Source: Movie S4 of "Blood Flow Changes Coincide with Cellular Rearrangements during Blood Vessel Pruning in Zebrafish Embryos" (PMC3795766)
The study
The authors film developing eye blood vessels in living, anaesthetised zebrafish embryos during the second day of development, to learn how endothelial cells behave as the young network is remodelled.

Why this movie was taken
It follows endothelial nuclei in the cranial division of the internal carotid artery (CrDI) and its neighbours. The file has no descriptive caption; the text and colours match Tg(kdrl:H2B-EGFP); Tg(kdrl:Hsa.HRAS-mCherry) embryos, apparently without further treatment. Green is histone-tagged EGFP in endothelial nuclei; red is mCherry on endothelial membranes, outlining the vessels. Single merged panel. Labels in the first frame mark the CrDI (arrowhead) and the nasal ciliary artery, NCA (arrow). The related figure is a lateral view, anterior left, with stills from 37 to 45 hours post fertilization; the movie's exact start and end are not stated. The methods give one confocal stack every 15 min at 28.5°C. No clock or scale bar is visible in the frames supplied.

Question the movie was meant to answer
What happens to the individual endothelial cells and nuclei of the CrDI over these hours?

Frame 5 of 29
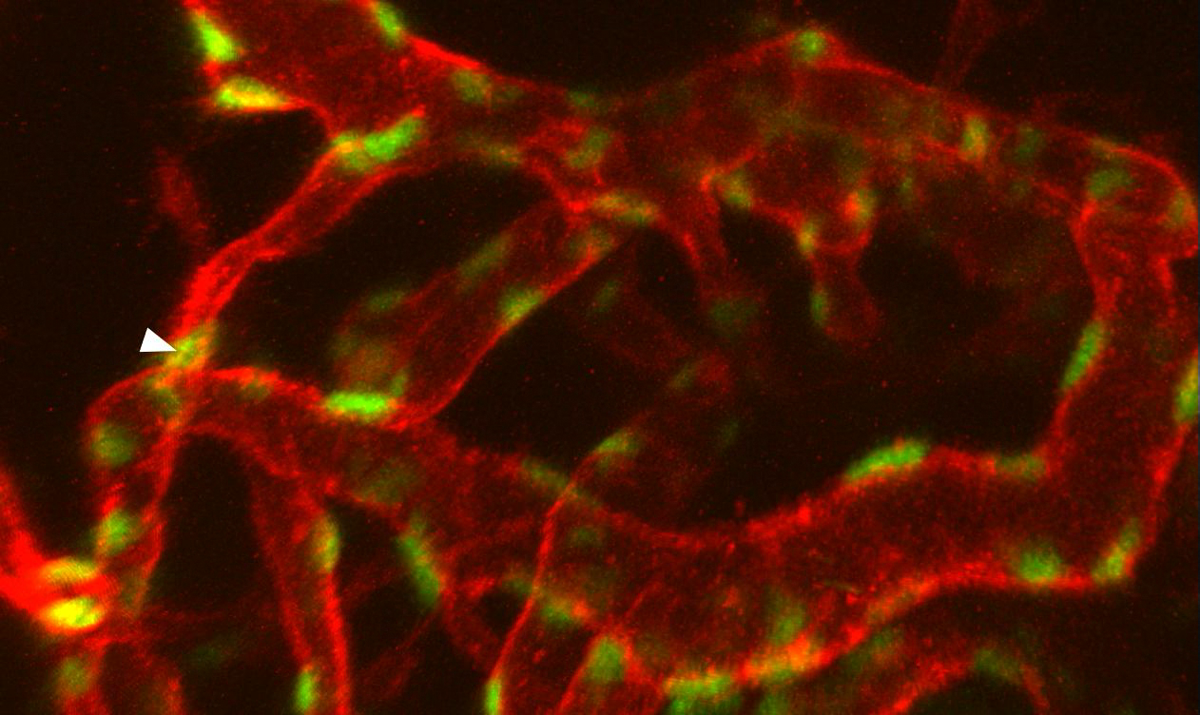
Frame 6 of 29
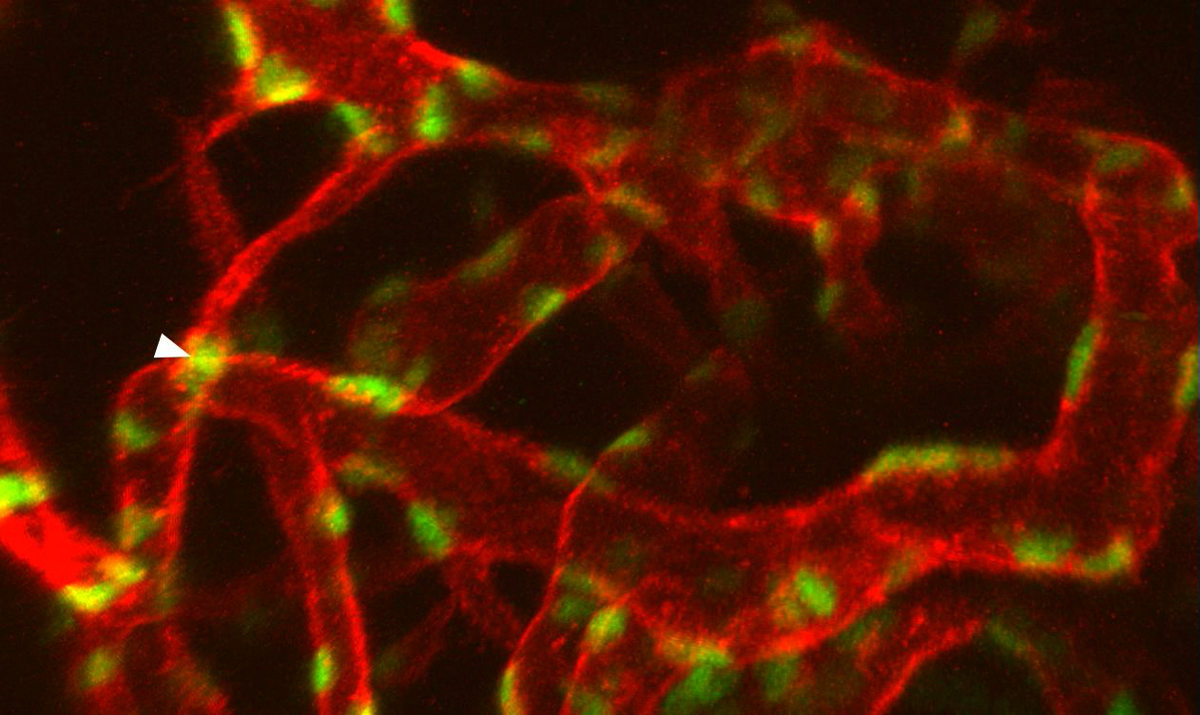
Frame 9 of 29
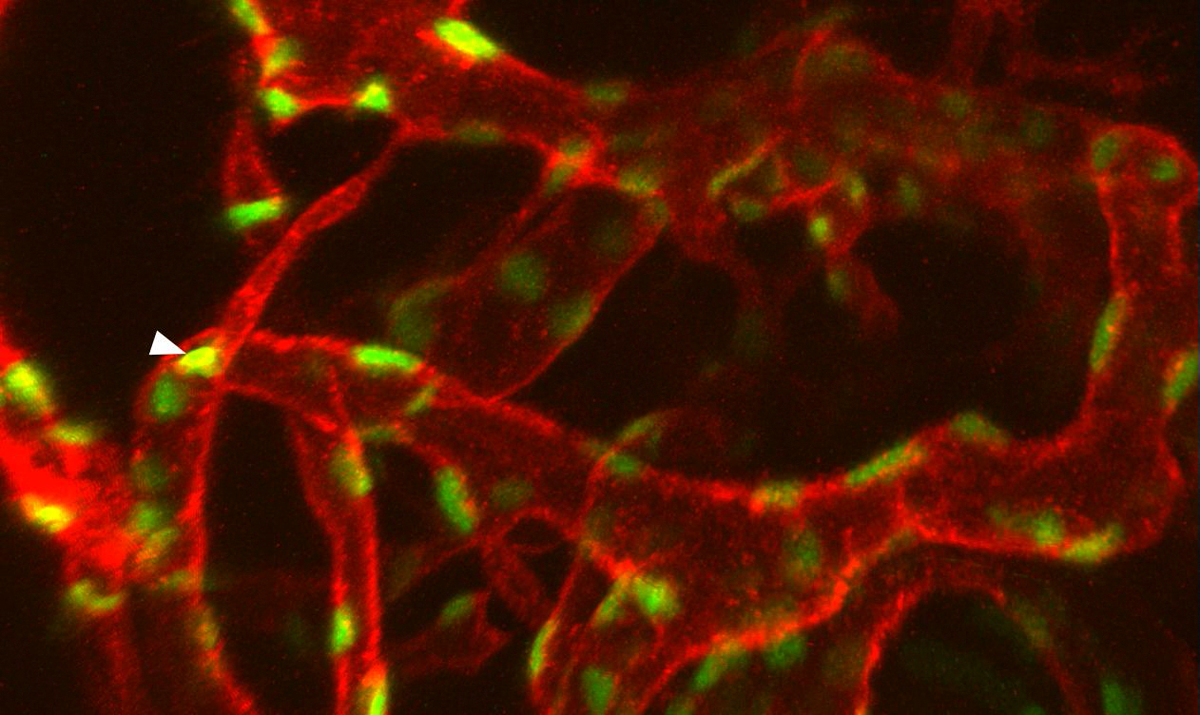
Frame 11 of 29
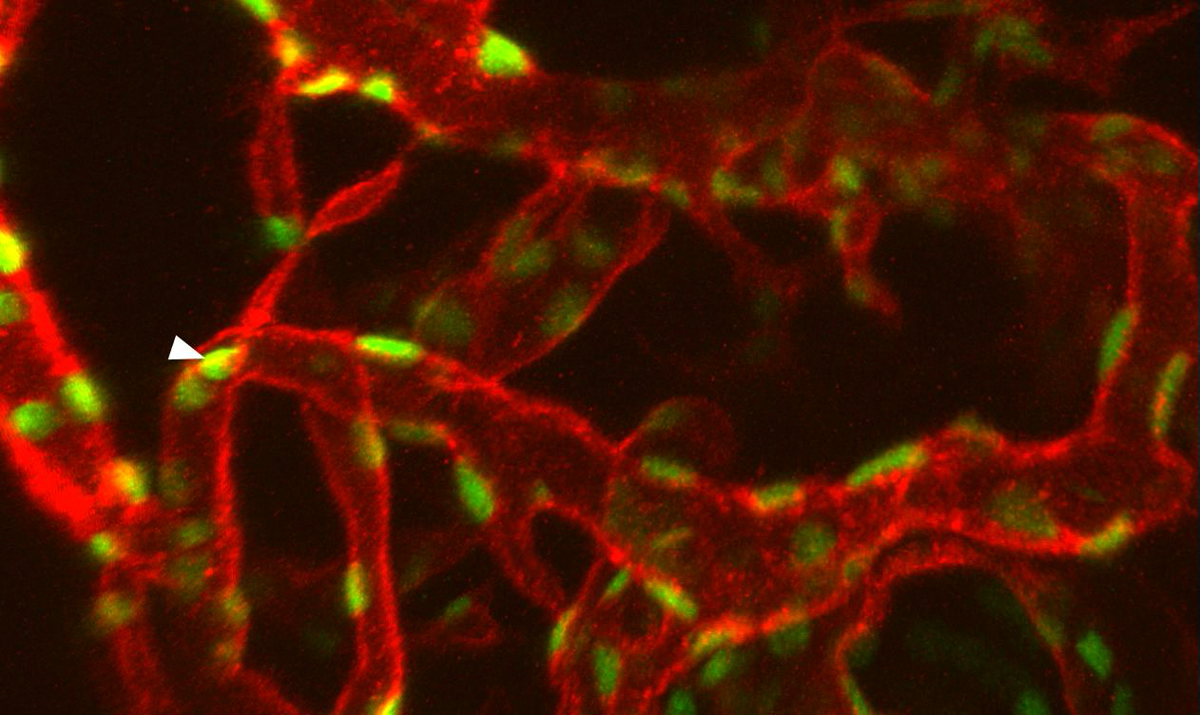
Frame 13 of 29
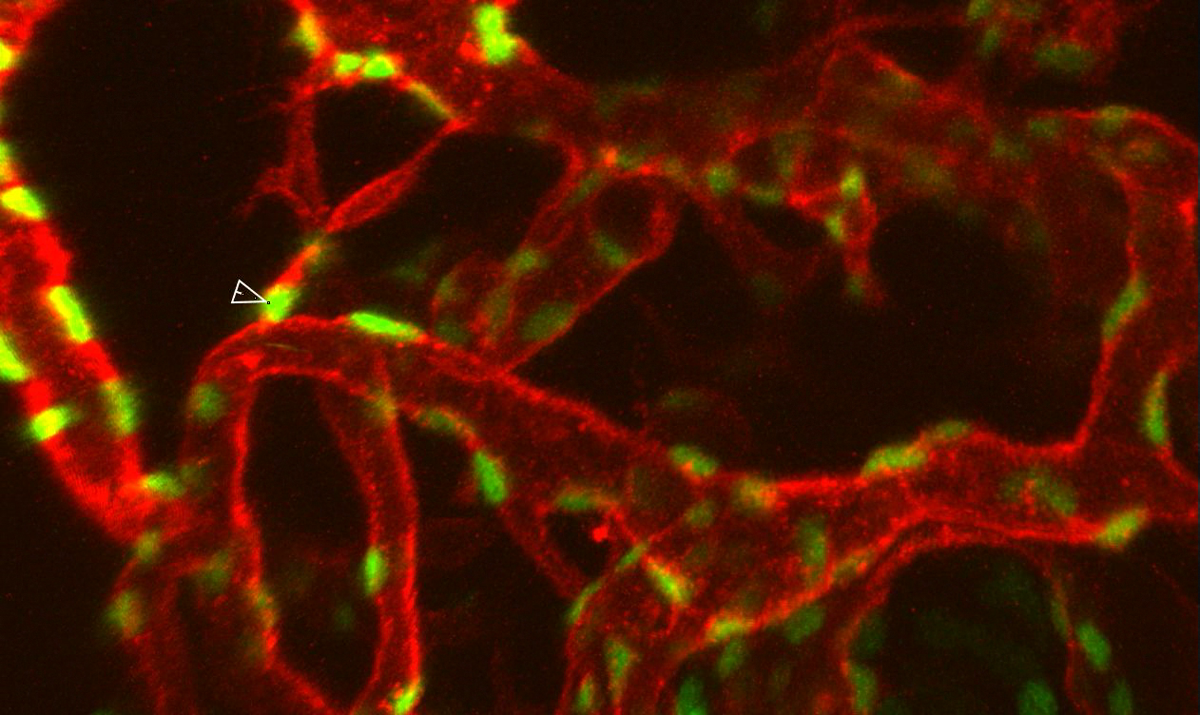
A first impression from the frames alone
A CrDI nucleus crosses into the limb, stays about an hour, then returns to the regressing segment. The marked nucleus reaches the junction (frame 6), sits on the limb beside a dimmer resident nucleus (frames 8-11), is drawn out and two-lobed across the foot (frame 12), and is one compact body inside the CrDI by frame 13. The limb nucleus stays in place, so drift or a swap with it is unlikely. Pruning by migration is usually read as one-way exit. Here nuclear position reversed without the link breaking. Inference: the cell spans both vessels, and the nucleus moves within it or is pulled by CrDI tension. A return to a dying segment would also leave the cell stranded there.

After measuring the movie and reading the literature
Nucleus dips into neighbouring vessel, then comes back
In one cell of one zebrafish embryo, filmed in flat projection, a nucleus at the foot of a vessel being removed shifts about one nuclear length over the neighbouring surviving vessel, stays about five frames, is drawn out into two lobes, and moves back.

First, what could not be tested. There are no z stacks, no single-cell outline and no second embryo: this is one nucleus in one movie, and none of the five other movies can show the event.

The dorsal CrDI is a small artery at the front of the eye that is removed after the NCA joins it. One endothelial nucleus sits at its foot. The first reader said this nucleus enters the limb beyond the junction, stays, and returns. In projection that is correct. Relative to the outer wall of the arch it lies 16-21 px on the CrDI side at frames 4-5, on the wall at frame 6, 20-28 px inside the limb outline at frames 7-11, and 17-22 px on the CrDI side again at frames 13-15. Its distance from a resident limb nucleus, which needs no wall, falls from 120 to 32 px and recovers to 126, while a control distance declines without reversing. Drift is smooth. At frame 12 the nucleus is an hourglass along the CrDI axis.

What counts against a simple reading? The swing is one nuclear length, 6-7 um by my scale. Without depth, the nucleus may only overlie the limb. A dim second nucleus lies beneath it at frames 4-6 and is not followed past frames 7-8. Green totals vary twofold and pixels saturate, so the roughly constant signal in frames 9-13 only favours one nucleus. The stay is five frames; minutes are nominal because the figure's times do not fit the movie.

The red channel shows CrDI membrane crossing the limb outline in frames 7-12, and a bright clump left in the limb at frame 13. I infer one cell with its foot draped on the limb, its nucleus shifting into the foot and back as the foot is withdrawn. That the cell spans both vessels is supported but not proved. Tension or any other cause is untested.

Around frame 20 the nucleus is on the wall again, and fragments lie on both sides of the junction at frames 21-23. The authors report apoptosis in this movie, but I did not trace the fragments, so 'stranded and therefore dying' is speculation.

The paper describes a contact cell retracting into the dorsal CrDI and cells entering the ventral CrDI in 2 of 9 movies. Its Fig 3A stills contain the positions without remark. Lenard 2015 shows a bridging cell's nucleus leaving its last contact. What is left as new is a single return excursion.

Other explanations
1. Overlay only: the foot attaches to the lateral face of the limb and the nucleus lies over the limb without entering it. About 20%. For: projection, one-nuclear-length swing. Against: nothing decisive; the resident-to-marked distance falls fourfold and recovers while vessels drift smoothly, so there is real displacement, but not necessarily entry.
2. Identity swap between two overlapping nuclei at f6-12. About 10%. For: dim crescent at f4-6, two-part body at f7-8, twofold spread of green, saturation. Against: no second bright nucleus is left in the limb at f13, and f9-13 totals do not double.
3. Fragmentation or division at f12, or motion during the stack. About 5%. Against: one compact nucleus in f13-18; stack motion could make the neck but not the f11-to-f13 displacement.
4. Arrowhead or display artefact: excluded, since the annotation was masked.

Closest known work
NEAREST: PMC4401649 Lenard 2015 (opened, passages): a last bridging cell keeps a spot-like contact with one major branch while its nucleus moves toward the other. Same: the nucleus leaves the contact while the cell still spans. Left as new: a prior excursion over the surviving vessel and a return into the pruning segment, n = 1.
PMC3795766, source (opened): retraction of a contact cell into the dorsal CrDI; ventral entry in 2 of 9 movies; no back-and-forth.
PMC8318303 klf6a, caudal vein (opened, passages): nuclei move with or against flow in regressing branches, two halting mid-branch.
PMC4401640 Franco 2015 (opened, passages): polarised migration; 'metastable' balanced movement.
PMC3419171 Chen 2012 (opened, passages): 37/45 nuclei move to unpruned segments; one-way.
PMC6031709 (opened, passages): apoptosis in pruning brain vessels, possibly from failure to integrate.
PMC6594931 (abstract only): frequent U-turns of endothelial cells in aortic explant sprouts, so reversal itself is known.

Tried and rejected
Drift as cause: rejected. Arrowhead contamination: masked. Fixed-circle intensity budget: distorted, since the resident mask cuts into the target at f11 and the neighbouring NCA nucleus may enter at f15; reported but not relied on. Component budget: kept as weak evidence because of the twofold spread and saturation. Dating frames from Fig 3A: 44.25 and 45 hpf fit about f21 and f24, but the 37 and 40 hpf stills do not then fit 15 min per frame. Repeats in S1 and S6: not possible. Published description of a nucleus returning to a pruning segment: none found in six papers opened, mostly as passages, and six searches.

